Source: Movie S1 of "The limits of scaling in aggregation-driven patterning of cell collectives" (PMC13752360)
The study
The authors take tailbud and posterior presomitic mesoderm (PSM) tissue from E9.5–E10.5 mouse embryos, dissociate it mechanically, and culture the cells on fibronectin-coated areas of defined size. They use imaging, chemical inhibitors and modelling to study how cell fate patterns relate to the size of the cell group.

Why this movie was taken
It is part of the basic description of the culture over time; no inhibitor is mentioned for it. The cells come from a reporter mouse line for T (Brachyury), a marker of posterior identity. Only the T reporter channel is shown, in blue; brighter means higher T reporter activity. The text describes cells on disks about 450 µm in diameter for this experiment. Single panel, live confocal imaging, one z-slice (5 of 13). One frame every 5 min; the printed clock gives minutes after tissue dissociation, from 200 to 895 min. Scale bar 100 µm.

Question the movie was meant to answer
Does the distribution of T reporter signal and of the cells across the disk change over time, and if so how, when and where?

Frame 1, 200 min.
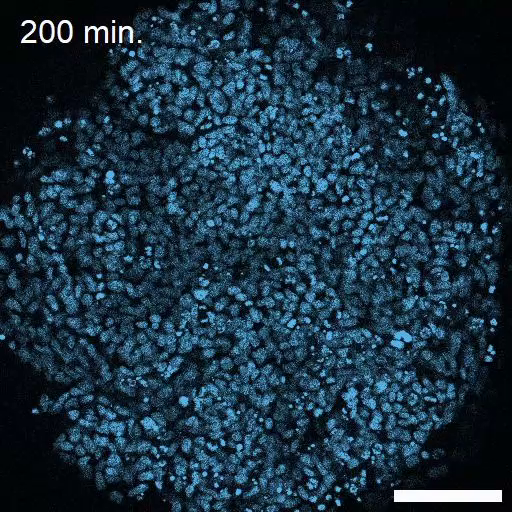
Mouse tailbud and posterior PSM cells have been taken apart and reseeded as one crowded colony on a fibronectin disk, to which they probably attach through integrins. In the embryo, Wnt and FGF signals sustain T (Brachyury) in posterior progenitors. As cells are left behind by the elongating tail, they lose T and move toward a segmenting, somite-forming fate. Dissociation removes the embryo's axis and scrambles neighbours, so the culture tests whether cells can rebuild differences in fate from their own interactions and the limits of the group.

At 200 min the cells already cover nearly the whole disk as a tightly packed population, with notches along the margin where it is not fully occupied. Most still carry posterior identity: T reporter marks nuclei from the middle to the rim. The mixture is not perfectly even. Neighbours differ, and one broad patch of stronger nuclei, more than 100 µm across, already lies between the disk centre and the top margin, while the middle is as strong as the outer zone overall, so there is no low-T centre. Cells of different original T level that were incompletely mixed could explain this; differences in depth within this single optical slice could add to the patchiness. Small, intensely bright round bodies, many near the margin, are probably condensed nuclei or fragments of cells damaged by dissociation, though some may be mitotic. Because reporter protein can outlast transcription, its brightness may lag behind current T expression.

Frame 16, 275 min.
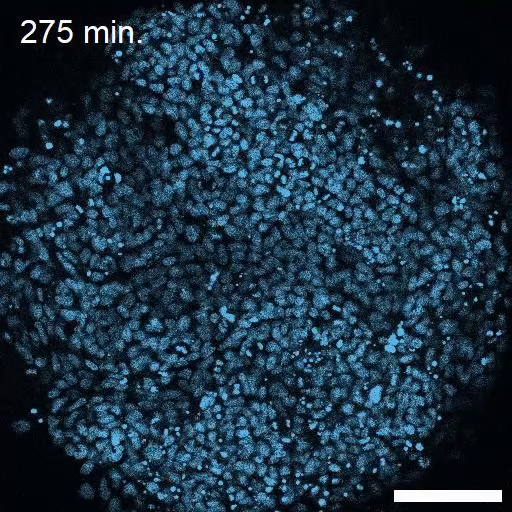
The cells are rearranging while broad differences in T level begin to appear. T reporter still marks nuclei from the middle of the disk to its rim, so most cells keep a posterior signal 75 min on. The strong upper patch persists and now reaches obliquely toward the right of centre, while nuclei left of and in the centre have become about 10% weaker as a population. The contrast is faint and not yet centre-to-edge. Individual nuclei followed over this interval show no clear dimming, so mixing, a small T decline or movement through the slice could each produce it.

The packing itself is fluid: neighbours shift, a notch in the lower-left margin largely fills, and a sparse pocket below the centre, off toward the right, persists for much of the interval before nuclei occupy it by 275 min. PSM cells are motile in the embryo, under FGF influence, so crawling on fibronectin together with new cell–cell adhesion probably drives this, though cells moving through the optical slice would contribute. Elongated nuclei lie in curved rows left of centre, which suggests locally aligned or stretched cells.

One intensely bright cluster persists throughout, longer than a typical mitosis, favouring dying cells or debris there.

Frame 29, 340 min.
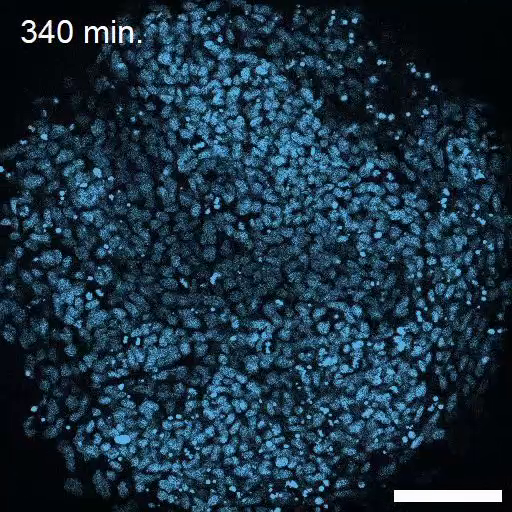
The low-T domain is emerging: nuclei with weaker T reporter now make up a more continuous territory from the upper left of the disk into its middle. The strong patch present from the start forms a broad band from the top toward the right, and another strong region fills the lower part. The dim territory is off-centre, so there is still no clear centre-to-edge order. Interior nuclei that can be followed dim by roughly 9% per hour, while those in the lower region do not, so falling reporter in resident cells probably contributes. The strong upper nuclei vary too much to judge, and cells sorting or shifting height in this optical slice could add to the contrast.

The cells keep exchanging places: nuclei occupy a gap in the upper left, and the curved rows left of centre lose much of their alignment, so that alignment was transient. In the lower right, two closely paired, bar-shaped bright nuclei around 310–320 min probably mark a division, so some T-reporter cells seem to be cycling. The persistent bright cluster breaks up by 340 min, consistent with debris dispersing or leaving the slice.

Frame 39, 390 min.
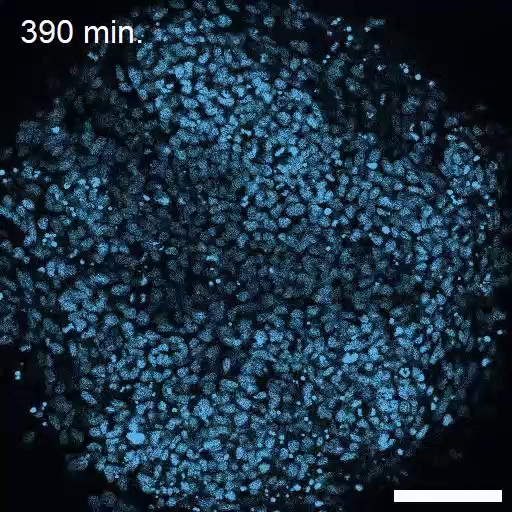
The contrast between high- and low-T cells is persisting and sharpening, so it looks less like chance mixing. Low-T nuclei now hold a broad territory from the upper left through the middle and somewhat to the right. Stronger nuclei flank it in the upper band, on the right, across the lower half and more weakly on the left. This hints at a low-T interior, but the rim is not uniformly high: nuclei at the upper-left and upper-right margins are sparse and dim. Local T loss, perhaps from falling Wnt/FGF signalling, or sorting of unlike cells could explain it; one optical slice cannot exclude differences in cell height.

Cells keep repacking: a slit between nuclei in the lower left closes by about 365 min, and by 390 min a small ring of nuclei lies nearby, possibly a transient rosette. Paired bright bars at 340, 365 and 390 min look like separating chromosomes, supporting continued division. The large bright body at lower left changes shape but persists, so it is probably dead-cell material.

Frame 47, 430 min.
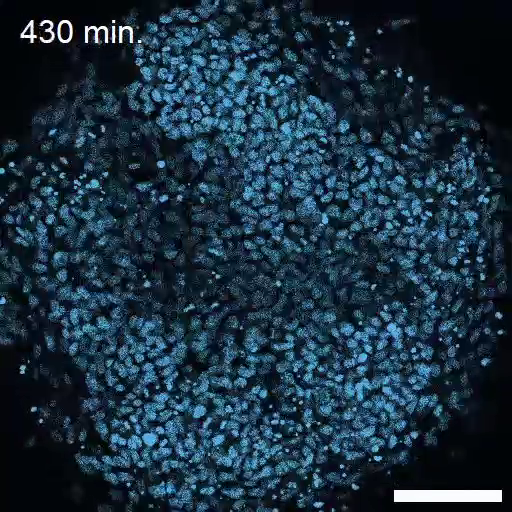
High- and low-T cells are diverging further, and the upper high-T domain gains a clearer border. The strong upper group shortens from the long oblique band of 375–390 min into a lobe running from the top margin toward the right of centre. Its edge facing the upper left sharpens, most clearly by 425–430 min, as a dark notch opens beside it at the margin; cells without reporter would be invisible there. Nuclei in the lobe stay about 12 µm apart, so this is not evident compaction. Over this period its nuclei tend to hold or gain signal while interior nuclei slowly lose it, so a change in T level within cells is at least as likely as sorting or cohesion, and movement out of the slice could also sharpen the border.

The lower high-T region sets itself off from the dim middle, and consists of a left and a right patch joined by weaker nuclei. Sparse, weaker nuclei lie outside it at the lower-left and right margins. The low-T territory still reaches the upper-left rim, so the pattern is regional, not yet concentric. The possible rosette is no longer recognisable, so it was at most short-lived, and a small gap persists between the two lower patches as nuclei around it rearrange.

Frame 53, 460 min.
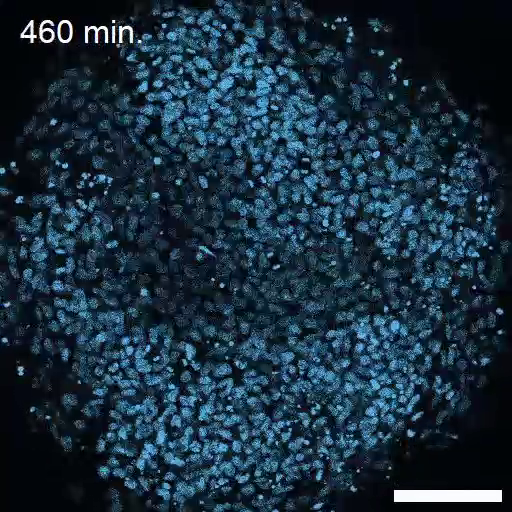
The low-T state is consolidating in the interior while high-T cells form an incomplete, arc-like surround. Stronger nuclei along the left side now run more continuously into the lower left patch, and weaker ones join that to the lower right patch, with the upper lobe still forming the other flank. The arc remains open at the upper left, where low-T cells reach the rim, so this is a step toward a ring, not yet concentric order. Dim nuclei still fill the middle, so cells are present there with low reporter. Slow reporter decline in resident cells probably continues there; sorting or differences in cell height remain possible.

The lobe's border persists but looks slightly looser, and dim nuclei occupy part of the notch beside it, so cells at this border keep moving rather than forming a fixed boundary. Sparse spaces at the upper-right margin also gain weak nuclei. The large bright body at lower left persists until 455 min, then is no longer distinct, probably having broken up or left the slice.

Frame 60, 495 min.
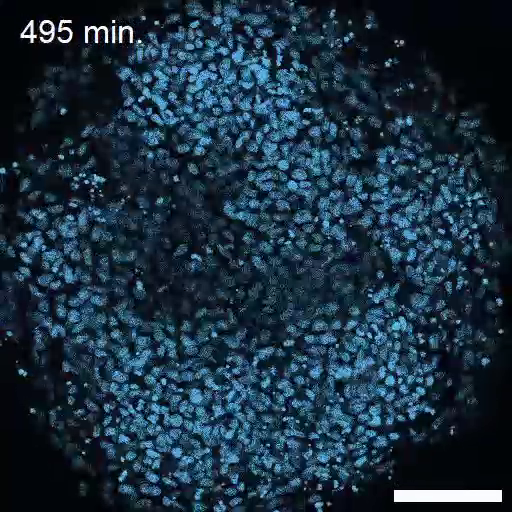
The high-T cells stand out more clearly from the low-T interior, and some borders between them sharpen again. The top lobe now also has a distinct edge toward the upper right, where only sparse, weak nuclei remain. Its inner end forms a sharp boundary with the dim centre, and the notch to its upper left reopens. Spacing between its nuclei is not reduced, so stronger reporter and a cleaner edge, rather than tighter packing, make it look dense. Left-flank nuclei separate somewhat from the lower mass again.

On the right, a narrow dark cleft appears between the interior and the high-T flank, clearest from about 485 min, as nuclei there shift. This movement at the border would fit local cohesion or contraction of high-T cells, probably with reporter decline on the interior side. Overall signal fluctuates between frames, so the further T loss in the centre is small and uncertain. T-negative cells are invisible in this channel, so dark notches and clefts may contain cells. The surround is still lobed and open at the upper left, an incomplete ring.

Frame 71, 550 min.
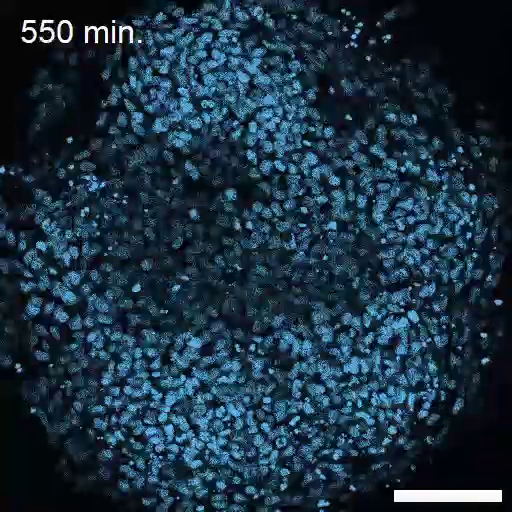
The low-T interior is becoming wider and more central, mainly because the high-T tongue that pointed into it fades. At 495 min the upper lobe still sent a tongue of strong nuclei almost to the disk centre. From about 520 min that tongue thins and dims, and by 540–550 min the strong cells are concentrated nearer the top margin, with a sparse pocket beneath them. Nuclei that can be followed in the tongue lose reporter without a net shift toward the rim, while equally bright nuclei in the lower mass brighten. Falling T reporter in place therefore explains much of the retreat; movement out of the slice is also possible.

The sharp inner boundary at 495 min was temporary. The cleft on the right also fills by about 515 min, while another opens between the right flank and lower mass at 530–540 min and narrows by 550 min. Meanwhile the left and right lower patches merge along the rim, as nuclei between them strengthen enough to form one bank by about 550 min. The surround remains an incomplete ring, weakest at the upper left.

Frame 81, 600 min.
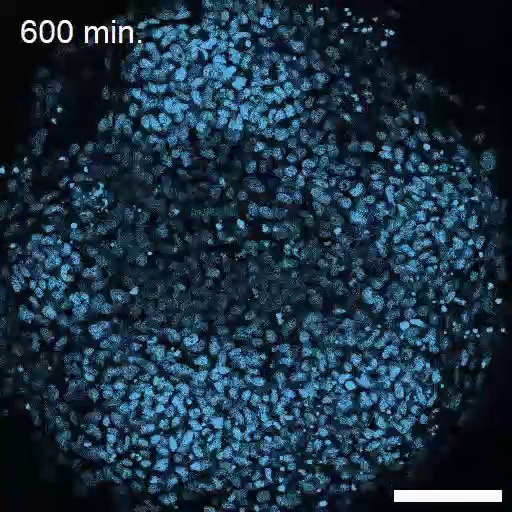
The high-T cells settle into distinct regional groups around the low-T interior. The upper lobe shortens and becomes blunter as its inward extension disappears, most clearly from about 565 to 575 min, leaving weaker nuclei beneath it. The nuclei left of that fading extension keep low reporter, so T decline in place probably still drives the retreat. The left-flank nuclei form a small group near the rim by 600 min, with weaker nuclei between it and the lower mass, and the right-flank group enlarges. The newly joined lower mass stays one bank. Nuclei within the groups keep a spacing of about 12 µm while their reporter slowly rises, so the groups gain T signal rather than visibly compacting; cohesion through cadherins and actomyosin may help hold them together.

The lower mass's inner edge withdraws slightly toward the rim on its right but not on its left, with intermediate-signal nuclei remaining there. The low-T interior is still populated, and the pocket beneath the lobe gains dim nuclei, so it was not a lasting hole.

At that inner edge, paired bright bars at 585 min move apart by 590 min, marking a probable anaphase: cells still divide at the border between the two states. A bright body nearby persists for the whole interval, so it is more likely a dying cell or debris.

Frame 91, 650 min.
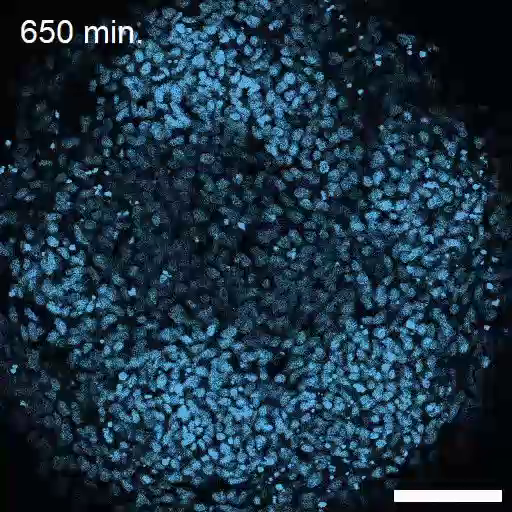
The high-T groups strengthen and enlarge around a rounder low-T interior, while the upper lobe briefly stretches. By about 640 min the lobe extends obliquely toward the right flank, and at 640–650 min a band of strong nuclei runs along its inner edge, with the margin outside it sparse and weak. Against the brightening groups on either side, however, the nuclei between lobe and right flank are no stronger than at 600 min, so this is a stalk, not a firm link. The left-flank group loosens into a longer crescent along the rim. Such shape changes suggest cohesive but fluid groups, probably balancing cell–cell adhesion against crawling on fibronectin.

A slit opens across the inner edge of the lower mass by 610 min, is longest around 610–615 min, then shortens to a small pocket that persists at 650 min. It lies at the seam between the two patches that joined around 550 min, so it could mark incomplete fusion, local tension, or T-negative cells invisible here.

Dim nuclei still fill the interior, without clear further loss of reporter, while nuclei in the strong groups keep gaining it. The surround remains weakest at the upper left and is still not a closed ring.

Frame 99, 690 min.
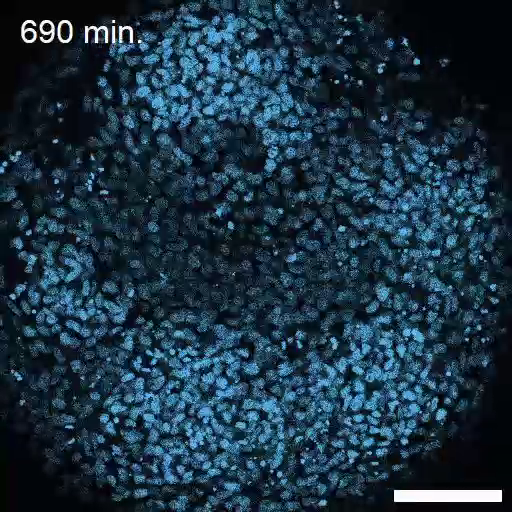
The high-T cells continue as separate groups: the upper lobe withdraws its stalk toward the right flank. From about 670 min the lobe shortens, and the stalk shrinks to a short hook of strong nuclei, with mostly weaker nuclei beyond. The separation between lobe and right flank is now deeper than at 600 min. Stretching followed by withdrawal suggests that cohesion, perhaps through cadherins and actomyosin, competes with crawling, rather than a one-way closure into a ring. The left-flank group keeps gaining strong nuclei.

The pocket in the lower mass fills by about 675 min as nuclei move in. Cells along that mass's inner border then separate from the dim interior, opening narrow gaps at 685–690 min; local tension or cells without reporter could explain these. At the same border, a single bright bar at 685 min becomes two by 690 min, probably metaphase passing into anaphase.

The interior remains populated by low-T cells without clear further loss of reporter. The surround is still lobed and open at the upper left.

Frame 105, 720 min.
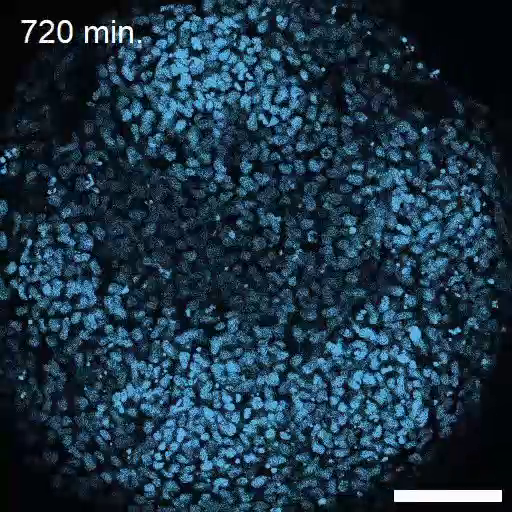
The high-T cells remain in separate groups around a low-T interior that now sits closer to the disk centre. The upper lobe's hook of strong nuclei draws back within about 10–15 min, leaving a blunter inner edge, and weaker nuclei occupy the pocket beside it. The left-flank group stays a compact-looking cluster near the rim. On the right, strong nuclei thin along the inner side and concentrate farther out. These shape changes would fit local cohesion, but nuclei in the groups are not packed more closely than before, so reporter change in border cells could equally shift the edges.

Along the lower mass, nuclei close most of the gaps seen at 690 min by about 705 min, but a notch remains or reopens toward the interior, between its left and right parts. These short-lived gaps again argue against a fixed tissue boundary. A large bright body at its right-hand edge persists from 695 min, more like dying cells or a clump than mitosis.

Dim nuclei still fill the interior, and the surround remains open at the upper left.

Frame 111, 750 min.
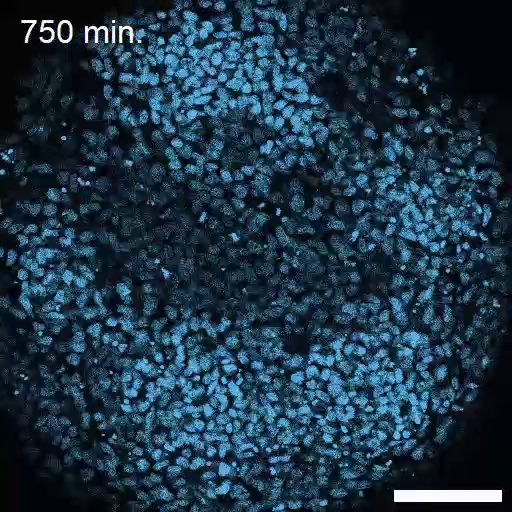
The high-T groups keep their places while their edges are reshaped, so the low-T interior neither clearly widens nor shrinks. The upper lobe now ends in a fairly sharp, slightly concave edge, with strong nuclei along it, dimmer nuclei filling the area just beneath, and a dark notch deepening on its right side, where lobe and right flank are now well separated. On the right, strong nuclei concentrate in a group nearer the rim. The right part of the lower mass loses an inward bulge and flattens, but its left part and the lobe's inner edge do not retreat. Nuclei in the strong groups are brighter than earlier while interior nuclei stay level, so contrast still grows through rising reporter in the high-T cells.

The notch in the lower mass changes from a slit at 720–730 min to a rounded pocket about one to two nuclei wide, which persists to 750 min. It again lies near the seam between the two joined parts. Cells pulling together on either side could open it, but T-negative cells might occupy it.

The left-flank group loosens slightly, so the groups do not change in step around the disk. The upper left remains low in T.

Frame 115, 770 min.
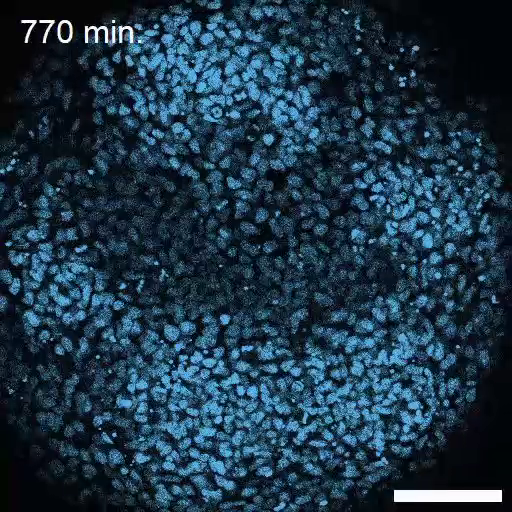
The lower high-T mass, joined since about 550 min, becomes more even along the rim. Intermediate and strong nuclei fill the weaker zone between its left and right parts, and the rounded pocket at its inner edge narrows from about 760 min to a thin slit by 770 min. Several nuclei near this edge lie flattened along it, which may reflect tension or crowding at the border between the two states, although the border itself stays graded.

The left-flank group gains strong nuclei and is more distinct by 765–770 min, with nuclei curving around a small centre that could be a brief rosette, and scattered stronger nuclei partly link it to the lower mass.

At the upper lobe, nuclei enter the notch on its right, and intermediate nuclei trail from its inner edge toward the disk centre, although the separation from the right flank is still near its deepest. Low-T nuclei still fill the interior, and the upper left remains weak.

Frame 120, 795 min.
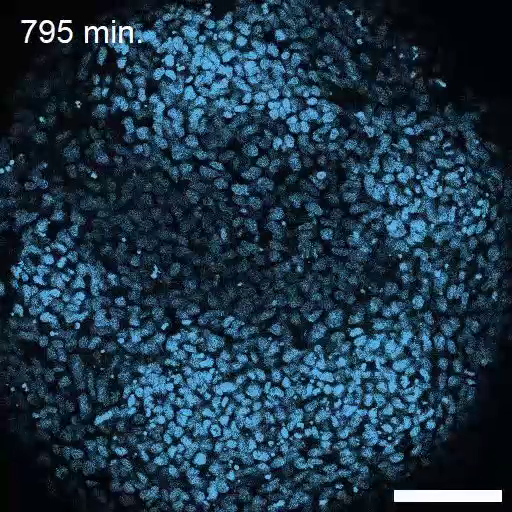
The high-T cells hold four regional groups around a low-T interior, and they are still remodelling those groups rather than closing a ring. The left-flank group is a distinct cluster near the rim, with mostly intermediate nuclei between it and the lower mass. The right-flank group enlarges, and weaker nuclei begin to fill the separation between it and the upper lobe. The lobe's inner edge becomes concave again by 795 min, with dimmer nuclei still filling the area beneath. Nuclei within the groups are not packed more closely, so recruitment or brightening of nearby nuclei explains the right group's growth better than contraction.

The lower mass stays joined along the rim, but the slit at its inner edge reopens into a pocket, most distinct at 785–790 min, then partly narrows. A gap recurring near the seam between the mass's two parts suggests a mechanically weak junction, though cells without reporter could sit there. A narrow cleft also forms beside the upper lobe toward the upper-right margin.

Interior nuclei show no clear further T reporter loss.

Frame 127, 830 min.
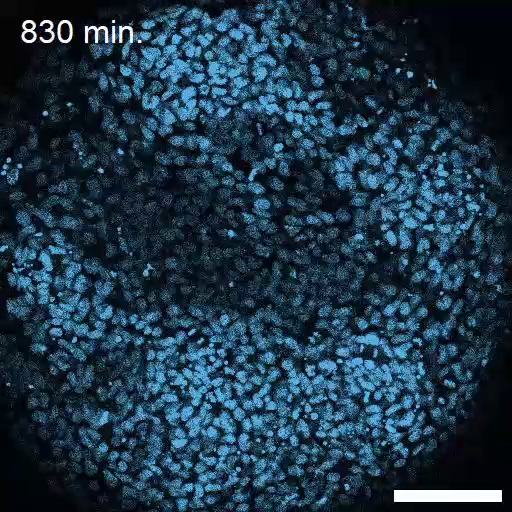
The high-T cells are linking their groups sideways along the rim, so the surround becomes more continuous again around the low-T interior. The clearest change is on the upper right: right-flank nuclei reach toward the upper lobe's lower corner, and strengthening nuclei narrow the separation that was deepest around 750–765 min. The left-flank group lengthens obliquely from about 810 min, and by 830 min its strong and intermediate nuclei run into the lower mass, a more modest gain. Nuclei near the lobe drift toward the gap at only a few micrometres per hour, so movement of motile, cohesive cells and brightening of cells already there could both contribute, as could movement into the slice.

Beneath the upper lobe, a dim area deepens from about 820 min and a small dark gap opens, while scattered stronger nuclei persist toward the centre; local separation, reporter decline or T-negative cells could explain this. The lower mass keeps a graded inner border of intermediate nuclei, and its recurrent pocket remains recognisable, supporting a weak junction there.

Low-T nuclei still fill the interior, and the upper left remains open.

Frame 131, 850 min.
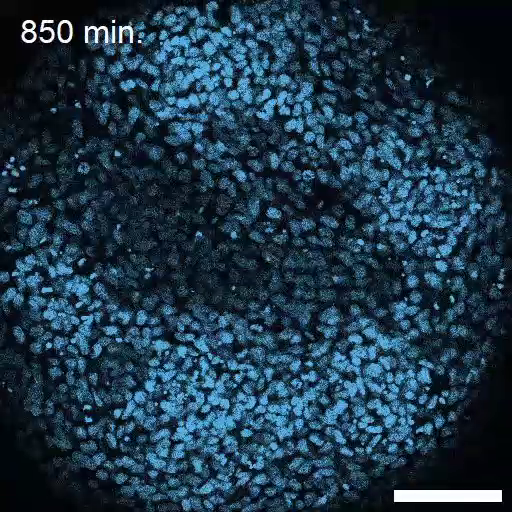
The high-T cells extend the sideways linkage seen at 830 min. Intermediate and strong nuclei now bridge the upper lobe's lower corner and the right flank, and the right-flank group grows and lengthens toward the lobe. The left-flank group stays joined to the lower mass but loosens. Crawling and neighbour exchange, balanced by cohesion, could produce these changes, with rising reporter in bridging cells possibly adding.

Beneath the upper lobe, the small gap closes by about 845 min as nuclei move in, so it was not a lasting separation. Stronger nuclei trailing toward the centre become fewer or dimmer, through reporter decline, withdrawal or movement out of the slice. A dark pocket deepens on the inner side of the right flank by 840 min and persists. The lower mass's recurrent pocket largely fills.

In the dim area beneath the upper lobe, a thin bar at 830 min becomes two parallel bars at 835 min, probably metaphase to anaphase, suggesting that low-T cells also divide. The surround remains open at the upper left.

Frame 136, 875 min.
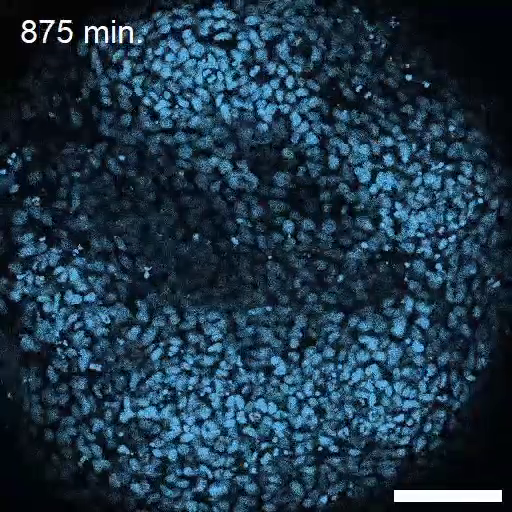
The high-T surround holds its arrangement around the low-T interior, with its strongest links at the upper right and lower left. The bridge between right flank and upper lobe persists but weakens slightly after about 860 min. The left flank still runs into the lower mass through intermediate nuclei. Some nuclei at the right end of the lower mass lie toward the right flank by 870–875 min, but signal between these two groups does not rise, so they are not clearly joining. Small changes like these fit cohesive groups whose cells still crawl and exchange neighbours.

The lower mass loses the strong inward peak of its right part: intermediate nuclei now line that border, with the strongest farther toward the rim. Reporter decline at the border, mixing or outward movement could each explain this. A small gap opens inside that border from about 865 min.

The dark pocket on the inner side of the right flank becomes less distinct by 870–875 min, so it was another temporary gap, while a cleft opens between the upper lobe and the upper-right margin. The upper left remains open.

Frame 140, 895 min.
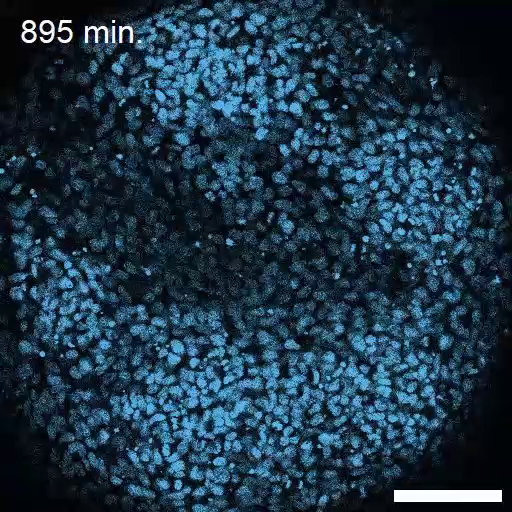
The high-T cells end the movie in a lobed, incomplete surround around a low-T interior. The upper lobe draws together: strong nuclei concentrate along a blunter inner edge by 890–895 min, while weaker nuclei still bridge it to the broad right-flank group, about as strongly as at 875 min. Within the lower mass, strong nuclei form a more even bank, bordered inward by a persistent band of intermediate nuclei with a small gap; its two original parts are now almost indistinguishable. Local cohesion competing with crawling could maintain these groups, while reporter decline at the border could maintain the graded edge.

Low-T nuclei still populate the interior, so the pattern is not simply an absence of cells there. Since 200 min, mixed T levels have become regional: nuclei in the upper and lower groups have gained roughly 20–30% in reporter signal and interior nuclei have lost about a third, with little change in nuclear spacing. High T now lies mainly toward the rim and low T inside, but the upper left remains low. Followed interior nuclei dimmed in place during pattern formation, so local T loss contributes, though sorting and cell-height differences cannot be excluded using this single-slice reporter.

